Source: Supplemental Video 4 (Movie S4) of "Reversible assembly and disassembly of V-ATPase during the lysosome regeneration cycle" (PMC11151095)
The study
The authors use normal rat kidney (NRK) fibroblasts to ask how the proton-pumping V-ATPase, made of a V1 and a Vo subcomplex, is regulated on endolysosomes and lysosomes in continuously fed cells. Cells given 30 mM sucrose for 24 h form sucrosomes, which are swollen endolysosomes.

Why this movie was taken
It is a fluorescence recovery after photobleaching (FRAP) experiment on individual sucrosomes in live clonal cells, by confocal microscopy at 37°C. Left: cells expressing Voa3-EGFP, an integral membrane subunit of Vo. Right: cells expressing V1G1-EGFP, a peripheral stalk subunit of V1. Top row: EGFP fluorescence (green). Bottom row: the same images as an intensity map (red high, green middle, blue low). EGFP in a selected region was bleached with the 488 nm laser at full power, then images were collected every 5-15 s. The bleached sucrosome in each panel is not marked in the two frames seen. The clock reads 11:45 in the last frame (probably min:s). Scale bar 5 µm.

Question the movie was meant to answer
What happens to the fluorescence of each tagged subunit on a sucrosome after bleaching, and over what time?

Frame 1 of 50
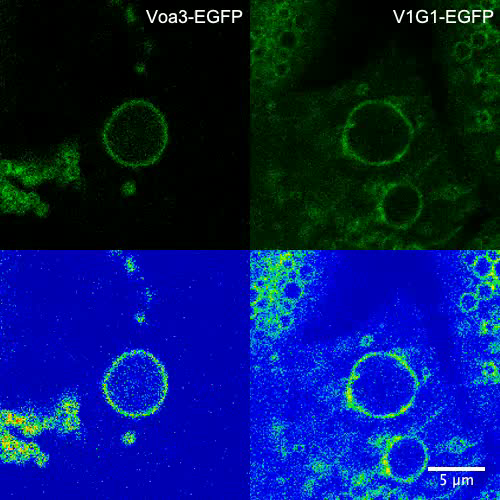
The V-ATPase on these sucrosomes is a two-part proton pump: V1, on the cytosolic side, hydrolyses ATP and, through its rotor, drives the Vo ring in the membrane to move protons into the lumen. V1 can detach from Vo and rebind, which is known from yeast and other cells to switch pumping off and on. Undigested sucrose has drawn water into these endolysosomes, swelling them to roughly 5-6 µm, so a single limiting membrane can be resolved and bleached. Voa3 is anchored in that membrane, so new fluorescent copies should arrive mainly by fusion or vesicle delivery; V1G1 could also arrive directly from the cytosol. Recovery of V1G1 without Voa3 would therefore point to V1 exchange.

Both subunits now occupy the sucrosome membrane, each outlining a continuous ring, so this appears to be the state before bleaching. Voa3 is otherwise confined to small puncta and a dense cluster of organelles, probably lysosomes and endolysosomes, with almost no signal in the cytosol. V1G1 also labels a second sucrosome and many smaller ringed compartments, over a diffuse haze that probably includes a soluble V1 pool. Its rim is brighter in places, perhaps where small organelles abut the sucrosome.

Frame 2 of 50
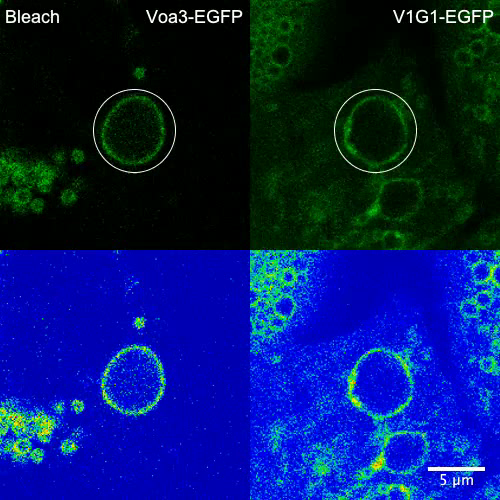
The sucrosomes still carry both subunits around their membranes: the bleach regions are now marked, but neither ring has visibly lost its EGFP, so this is the last reference state before the loss. Each circle encloses a whole sucrosome, which matters for interpretation. With no large unbleached stretch of the same membrane left to supply fluorescent protein by lateral diffusion, any recovery must come from the cytosol or from other organelles.

Those other organelles are moving. The dense Voa3-positive cluster has loosened into separate small compartments, some with a resolvable rim, and the one just below the sucrosome has left the focal plane or moved away. This is probably motor-driven traffic on microtubules. Small V1G1-positive organelles now crowd against one side of the neighbouring sucrosome, which supports the earlier idea that bright rim patches reflect contacts. Contact alone does not show fusion. Both marked sucrosomes have become slightly less round, so their membranes appear deformable rather than rigidly taut.

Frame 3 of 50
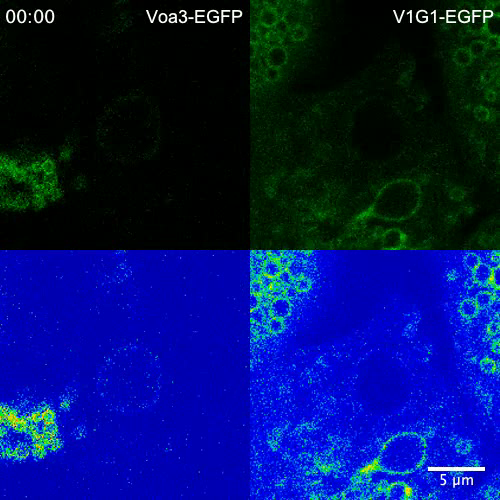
The V-ATPase on both target sucrosomes has just lost its fluorescence, which sets the zero point. Bleaching destroys the EGFP chromophore, so the dark pumps probably remain in place. Voa3 survives as a faint, speckled ring at roughly a seventh of its earlier brightness, showing that this sucrosome is intact and that a small unbleached fraction will count towards its baseline. V1G1 has no distinct rim left, and mainly the dark lumen marks its sucrosome.

The soluble V1G1 pool was bleached too: within a micrometre or so of the sucrosome the cytosolic haze is only about half its earlier brightness, while it is almost unchanged farther away. The depleted zone has no sharp edge matching the bleach circle, so fluorescent V1G1 is probably already diffusing in, but refilling is not complete. The first rise at the rim may therefore partly reflect this refilling; a slower rise would point to binding.

Potential donors remain: the Voa3 organelles are still bright and have regrouped, while the neighbouring V1G1 sucrosome keeps its rim. That sucrosome is now drawn into a teardrop towards its bright patch, suggesting that its membrane is being pulled or tethered there.

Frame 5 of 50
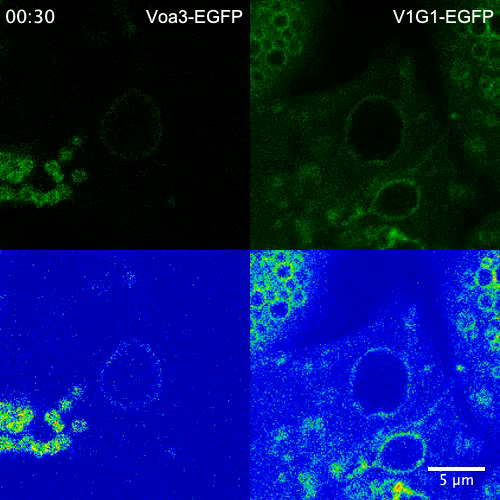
V1G1 is already returning to the bleached sucrosome: a thin rim reappears around most of its circumference within 15 s and persists at 30 s, at little more than half the unbleached neighbour's brightness. Voa3 gains only about 5% of its pre-bleach brightness over the same 30 s, evenly around its ring. GFP can switch reversibly into a dark state (PMC4169462), so that small early gain need not be new protein. This contrast favours V1G1 binding from the cytosol to Vo already in the membrane; fusion should deliver both subunits, and probably at local sites first. If V1 occupancy is steady, bleached copies must be leaving as fluorescent ones bind. The tag alone cannot show whether whole V1 or only subunit G exchanges.

The V1G1 lumen stands out more sharply than at time zero because the cytosol around it has largely refilled; this refilling may exaggerate the first step at the rim.

Voa3 organelles have spread apart, some lining up toward their sucrosome without touching it, so nearby membrane has not visibly supplied new Voa3. The neighbouring V1G1 sucrosome has lost the thick bright material at its tip but stays elongated, with a thin strand still leading away, so its tension has not clearly been released.

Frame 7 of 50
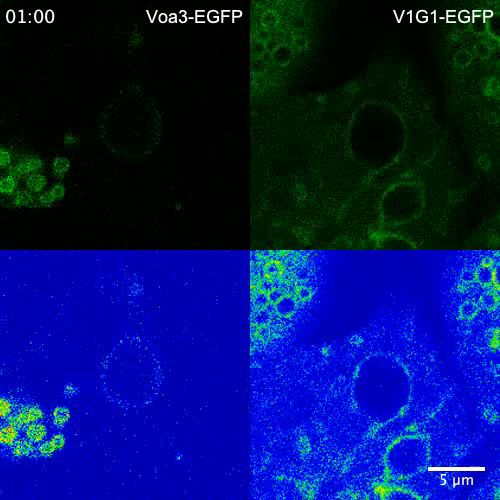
V1G1 keeps its regained place on the bleached sucrosome and probably adds to it slowly. By 1 min its rim is nearly continuous and slightly stronger, though still fainter than the neighbour's, while Voa3 remains a sparse, speckled ring with no gain. The persistent difference again favours V1 (or at least subunit G) exchanging with the cytosolic pool on Vo that stays put. The gain since 30 s is small, so a rate cannot yet be judged.

The brightest part of the V1G1 rim, facing the neighbouring sucrosome, runs on into a thin V1G1-positive strand, probably a tubule or flattened organelle pressed alongside. That patch should not be counted as recovery.

One Voa3 organelle came close to its sucrosome at 45 s, then was fainter and slightly farther off by 1 min, leaving no added Voa3, so no fusion is evident. The neighbouring V1G1 sucrosome, drawn to a corner and still trailing a thin strand at 45 s, is angular and less elongated at 1 min, so its membrane keeps being pulled into new shapes.

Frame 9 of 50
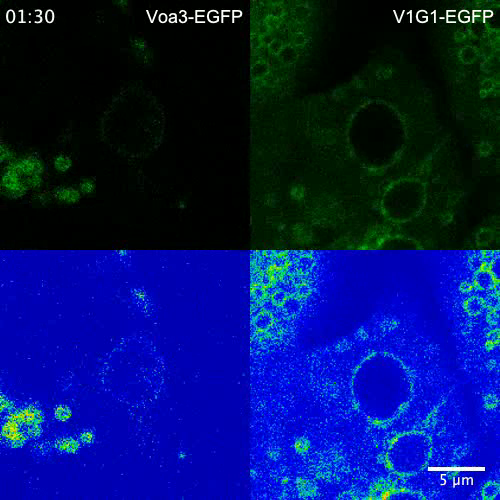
V1G1 keeps building up on the bleached sucrosome while Voa3 does not. By 1 min 30 s the V1G1 rim is crisper and nearly unbroken, at about two-thirds of the unbleached neighbour's brightness. That neighbour has not dimmed since bleaching, and the cytosol beside the sucrosome has stayed level since 45 s, so the gain is not simply a change of focus, imaging bleaching or refilling haze. It is spread around most of the circumference, as expected if cytosolic V1 (or subunit G) binds Vo across the whole membrane. The strand that ran off the rim has shortened to a cap at the side facing the neighbour, which fits a mobile, separate organelle pressed there; that cap still should not be counted as recovery.

The Voa3 ring remains sparse and speckled even though donors are mobile: several bright organelles have moved out of the cluster, and another Voa3 structure has brightened beyond the sucrosome's opposite side. A gap still separates them from the ring, so membrane delivery remains undetected over 90 s, though slow or rare fusion is not excluded.

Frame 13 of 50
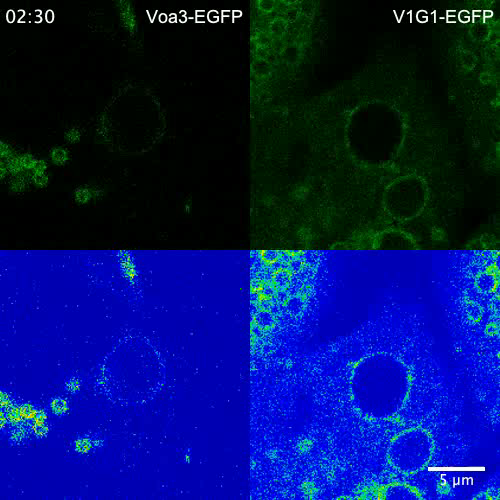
V1G1 is still accumulating on the bleached sucrosome, more slowly than in the first seconds. Its rim has gained since 1 min 30 s and reaches about four-fifths of the unbleached neighbour's brightness. Before bleaching it was the brighter of the two, so exchange is well short of complete. The gain is unevenly spread, and part lies where V1G1-positive material faces the neighbour, so some of it may be adjacent organelles.

Voa3 still outlines its sucrosome only faintly. From 1 min 45 s a weak patch lies on the side facing the donor organelles, and at 2 min to 2 min 15 s a faint Voa3 strand seems to run from it to the nearest donor. By 2 min 30 s the patch is brighter, while two donors line up towards it with a gap remaining. This may be a real contact, but the patch has not spread. Voa3 added by fusion should probably diffuse around the membrane within a minute or so, so a small adjacent organelle or obliquely cut membrane fits better.

The neighbouring V1G1 sucrosome, drawn out at 1 min 30 s, has become slightly rounder, consistent with easing tension.

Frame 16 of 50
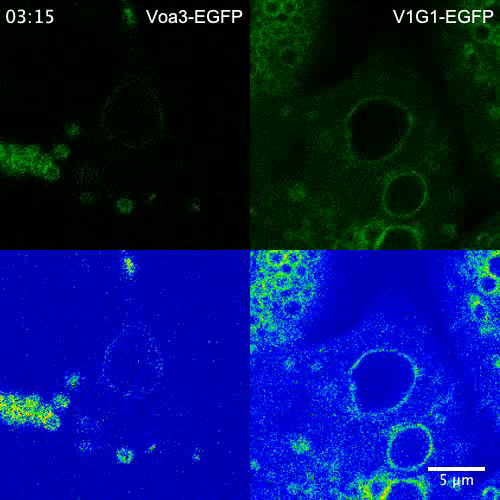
V1G1 holds its level on the bleached sucrosome, with no rise between 2 min 30 s and 3 min 15 s. The rim stays at roughly three-quarters to four-fifths of the unbleached neighbour's brightness, and the neighbour itself is steady, so recovery is incomplete. A pause this short cannot be told from slow exchange hidden in frame-to-frame variation. The bleached sucrosome has stretched into an angular oval while its rim stays continuous, so pump occupancy does not visibly change as the membrane deforms.

Voa3 has still not recovered. The weak patch facing the donor organelles is gone by 2 min 45 s, and the ring has not brightened, which favours a passing organelle or oblique membrane over fusion. The donors keep moving: the ringed one falls back against the cluster, while others spread out below the sucrosome.

This sucrosome has become pointed towards the elongated Voa3 structure above it. That structure dimmed, with a faint streak reaching towards the sucrosome at 2 min 45 s, then brightened again. A tether or shared cytoskeletal pull is possible, but no Voa3 transfer is evident.

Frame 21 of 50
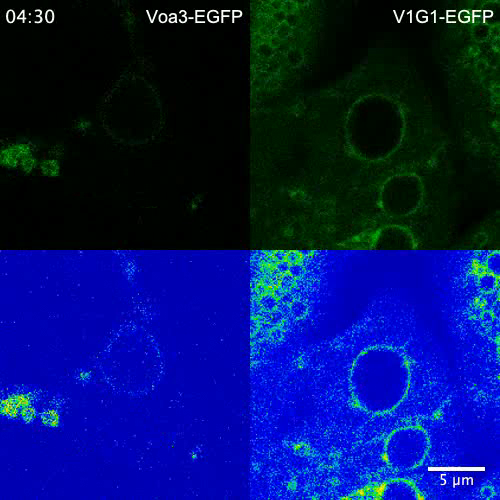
V1G1 is still accumulating on the bleached sucrosome: its rim strengthens by about 15% between 3 min 15 s and 4 min 30 s, reaching some 85% of the unbleached neighbour's brightness, while the neighbour and the nearby cytosol stay level. The bound pool is therefore still exchanging, minutes after the soluble pool refilled, which points to slow release and rebinding rather than diffusion. The rim stays continuous while the sucrosome changes from a slanted oval to an angular shape by 4 min and then an upright oval. Bright spots that appeared on its side and lower edge coincide with these corners, so small V1G1-positive organelles probably press or pull there; those spots should not be counted as exchange.

Voa3 still has not recovered. The faint streak above its sucrosome has become more persistent, reaching the pointed pole by 4 min 15 s as the bright structure beyond it fades. This strengthens the tether idea, perhaps a drawn-out tubule, but the ring does not brighten, so the streak supplies no detectable Voa3, even if the membranes are joined. Donor organelles below have left the focal plane, and one at the side has moved to within roughly 1.5 µm, again without visible contact or fusion.

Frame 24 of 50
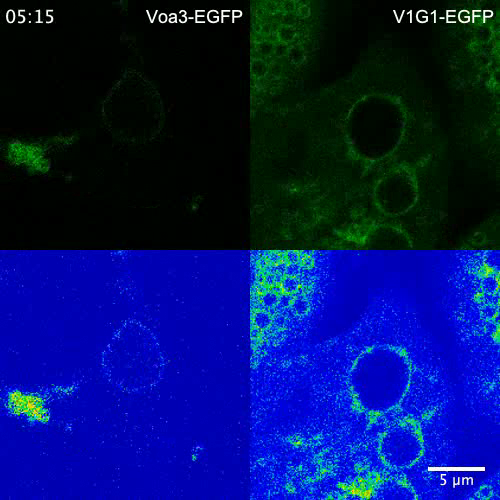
V1G1 stays level on the bleached sucrosome over these 45 s, at about 85% of the neighbour's brightness: the rim remains continuous, with no gain beyond frame-to-frame variation. What changes is the traffic around it. Small V1G1-positive organelles, one a resolvable ring, shift along the neighbouring sucrosome, and by 5 min 15 s a patch bridges the gap between the two sucrosomes. Both lumens stay separate, so this is docking or crowding, not visible fusion, and the bright lower rim should not be counted as exchange.

Voa3 remains unrecovered after more than 5 min. The organelle that had come close fades from view without leaving signal on the ring, and the ringed donor merges visually into a compact cluster, though its membrane may simply be overlapping others. A thin Voa3 process, probably a tubule or a stretched organelle, now reaches from that cluster towards the sucrosome but stops about 2 µm short. The streak at the upper pole brightens, then fades as the sucrosome becomes less angular, consistent with easing tension there.

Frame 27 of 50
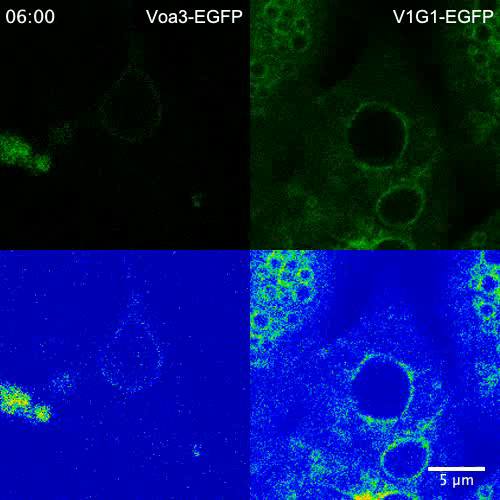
V1G1 occupancy hardly changes on the bleached sucrosome, at about five-sixths of the neighbour's brightness, but its rim is now uneven: from 5 min 45 s the side away from the bright rim fades while the rest stays clear. Local V1 release is possible, but an obliquely cut or slightly out-of-focus membrane is likelier, because pumps should mix around a single membrane. The neighbouring sucrosome has moved slightly away, widening the gap from about 1.6 to 1.9 µm as the bridging patch disperses, so that contact was transient and ended without fusion. A V1G1-positive strand still runs past the neighbour.

Voa3 shows no recovery at 6 min. The thin process seen earlier was gone within 15 s, when a faint Voa3 patch instead abutted the side of the sucrosome facing the cluster; the patch weakened within the next 15 s and left no brighter ring, so this brief contact delivered no detectable Voa3. A compact organelle then appeared beside the cluster, and another faint patch now lies between cluster and sucrosome, without visible contact. The upper-pole streak persists as the sucrosome becomes teardrop-shaped again, supporting repeated pulling or tethering without detectable Voa3 delivery.

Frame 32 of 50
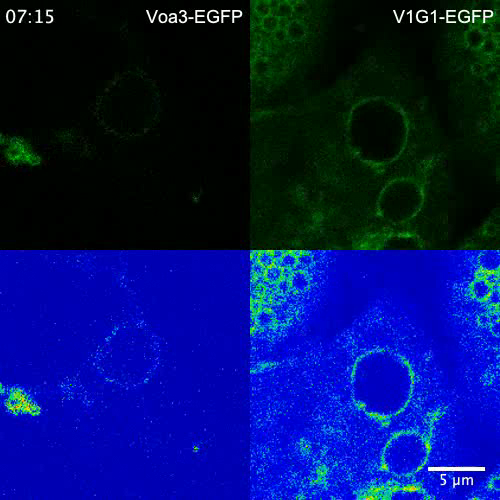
V1G1 on the bleached sucrosome creeps upward, to nearly nine-tenths of the neighbour's brightness, and the rim that had faded on one side is clear again by about 6 min 30 s. A focus shift or obliquely cut membrane therefore explains that gap better than local V1 release. Bright spots still mark its edge. One sits at a corner from about 6 min 15 s to 7 min and is gone as that side smooths, consistent with a small V1G1-positive organelle pressing or pulling there. Another persists at a slight inward dent, and the cap facing the neighbour remains. These probably reflect contacts, so they should not be counted as exchange.

Voa3 still shows no recovery after more than 7 min. Its sucrosome has rounded up while the upper-pole streak weakens, again suggesting eased tension. A bright Voa3 spot on the ring at 6 min 45 s is gone 15 s later, so it adds nothing lasting. The faint Voa3 patch has spread below the sucrosome's side to within roughly 2 µm of the ring, without visible contact or added rim signal. Continued traffic therefore still delivers no detectable Voa3, supporting V1 (or subunit G) exchange on resident Vo.

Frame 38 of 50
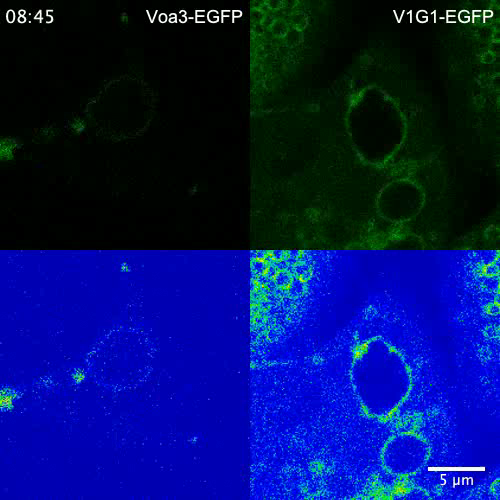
V1G1 rises a little further on the bleached sucrosome and by 8 min 30 s matches the unbleached neighbour, while small organelles appear to keep touching and leaving it. Part of this rise may come from those organelles, because the dimmest quarter of the rim gains less. Bright spots thicken one flank at 7:45, then mark the upper pole and the opposite shoulder at 8:00 and 8:15. They largely fade by 8:30 before a larger cluster abuts the rim at 8:45. Such brief, shifting spots fit passing V1G1-positive organelles better than fixed sites of V1 binding. The sucrosome lengthens into a lemon shape as V1G1-positive material again fills the gap to its neighbour, though both lumens stay separate.

Voa3 remains unrecovered at 8:45. The diffuse patch beside its sucrosome resolves into two small organelles by 8:00, stretches until its faint end meets the ring at 8:30, and a compact one now lies well within 1 µm of the ring, perhaps touching it. This is the closest approach so far by a bright donor, yet the ring as a whole has not brightened. Proximity, or even docking, has therefore not produced detectable Voa3 delivery, although fusion may still follow.

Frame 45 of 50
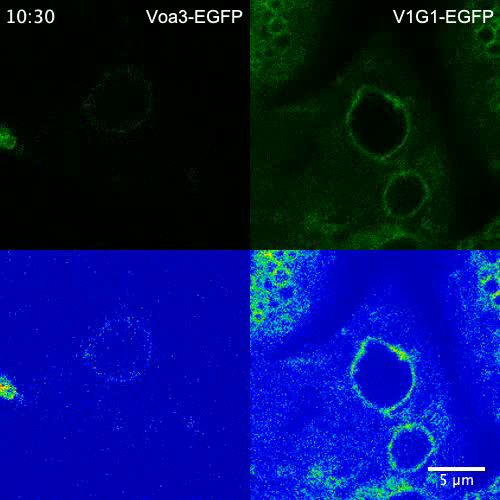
V1G1 has now levelled off on the bleached sucrosome, with a continuous rim as bright as the unbleached neighbour's and no overall gain from 9:00 to 10:30. This is probably near exchange equilibrium, yet the rim is only about three-quarters as bright as before bleaching, when it outshone the neighbour, so some bound copies may not exchange on this timescale. The rim is brightest at two opposite shoulders. One patch lasts from 8:45 to about 10:15, and the other, clear by 9:15, is still present, so some organelles probably stay docked for a minute or more. The material between the two sucrosomes partly resolves into small ringed organelles and thins, with no fusion of the two large lumens. The lemon-shaped sucrosome rounds up, then becomes pointed again beside the fading shoulder patch, consistent with renewed local pulling.

Voa3 still has not recovered. The bright organelle nearest its sucrosome is replaced at 9:00 by a weaker patch on the ring, which lies just outside it at 9:15 and then disappears, while the ring does not brighten. Departure from the focal plane is likelier than fusion, though a small delivery diluted around this large membrane could escape detection. The upper streak returns at 9:15–9:30, drawing the sucrosome to a point before it rounds again, still without visible transfer.

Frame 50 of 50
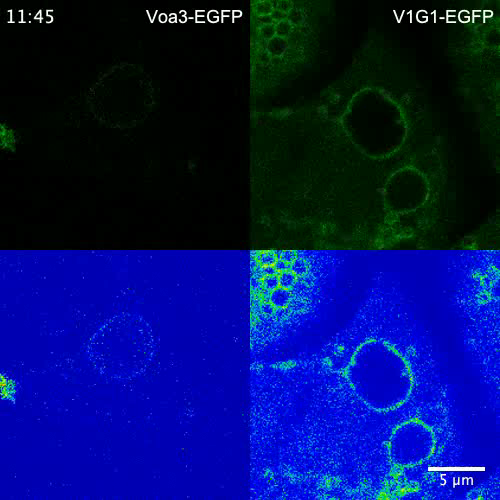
V1G1 ends the movie at the level it reached by about 8 min 30 s, while Voa3 has still not detectably recovered by 11:45. The faint, speckled Voa3 ring shows that the membrane is still present. Together these favour V1, or at least subunit G, cycling between cytosol and resident Vo over minutes, with Voa3 delivery by fusion too slow or small to see. The V1G1 rise took much longer than the cytosol needed to refill, so release and rebinding probably set its pace. Steady exchange does not by itself show how much V1 is bound, or whether pumping changes.

The shoulder patch on the V1G1 rim partly resolves into a small ringed organelle just outside it, supporting docking rather than a site of extra V1 binding. A spot also appears just inside the rim at 11:15, brightens, then fades; it could be an organelle indenting the membrane or overlapping it in depth, so uptake cannot be claimed. A V1G1-positive strand, with small organelles along it by the end, leads to the opposite side. The sucrosome becomes angular there and then partly rounds, consistent with pulling along a cytoskeletal track.

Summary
The V-ATPase on a sucrosome behaves as a fixed membrane part with an exchanging cytosolic part. Before bleaching, Voa3 (Vo) and V1G1 (V1) both outlined their swollen endolysosomes, and only V1G1 also showed a cytosolic haze. Bleaching at 0:00 left a faint Voa3 ring, no distinct V1G1 rim and a dimmed V1G1 haze nearby. A thin V1G1 rim was back within 15 s, as most of the haze refilled, and then strengthened for minutes: about two-thirds of the unbleached neighbour's brightness at 1:30, four-fifths at 2:30, nearly nine-tenths at 7:15 and equal from about 8:30 to the end. Voa3 gained only about 5% of its pre-bleach brightness in the first 30 s, then stayed flat, although bright Voa3 organelles moved nearby, one came well within 1 µm at 8:45 and fainter patches met the ring. V1, or at least subunit G, therefore probably leaves and rebinds resident Vo from the cytosol, while membrane delivery of Voa3 is too slow or small to see. Both sucrosomes repeatedly deformed and rounded, and small V1G1-positive organelles docked and left, without visible fusion of large lumens.

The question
V1G1 fluorescence recovers on the bleached sucrosome and Voa3 fluorescence does not, at least within 11:45. The V1G1 rim is absent in frame 3 (0:00), thin in frame 5 (0:30), nearly continuous in frame 7 (1:00), still rising through frames 13–32 (2:30–7:15) and level from about frame 37 (8:30). The half-time on this one sucrosome is about 2.5–3.5 min. Between about half and four-fifths of the lost signal returns, depending on how cytosol and imaging bleaching are corrected. The Voa3 ring is as faint in frame 50 as in frame 7. The movie answers the contrast clearly for these two sucrosomes, but reliable half-times and mobile fractions need raw intensities from many. It cannot show whether whole V1 or only subunit G exchanges, or how pumping changes.

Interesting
1. The Voa3 sucrosome is repeatedly drawn to a point beneath a Voa3-positive streak (for example 3:15) and then rounds up. This could be motor pulling or a membrane tether. I am sure of the shape changes, but not of their cause. Imaging microtubules and applying nocodazole would test it.

2. Small V1G1-positive organelles stay beside the bleached sucrosome, some for over a minute, yet the large lumens remain separate. They may be docked, with fusion limited by a later step. They also add to the late rise in rim brightness. Confidence is moderate, because overlap in depth can mimic contact. Fast three-dimensional imaging with a lumenal dye, plus HOPS or SNARE disruption, could separate docking from fusion.

3. V1G1 recovers over minutes, although most of the cytosol nearby refills within seconds, so release of bleached V1 probably sets the pace. The rim equals its neighbour at the end but was about 15% brighter before bleaching, so a stable fraction may remain. Confidence is moderate for the slow pace and low for the stable fraction. FRAP of other V1 subunits, such as A or B, would show whether V1 moves as a unit; repeat bleaching could reveal a stable fraction.

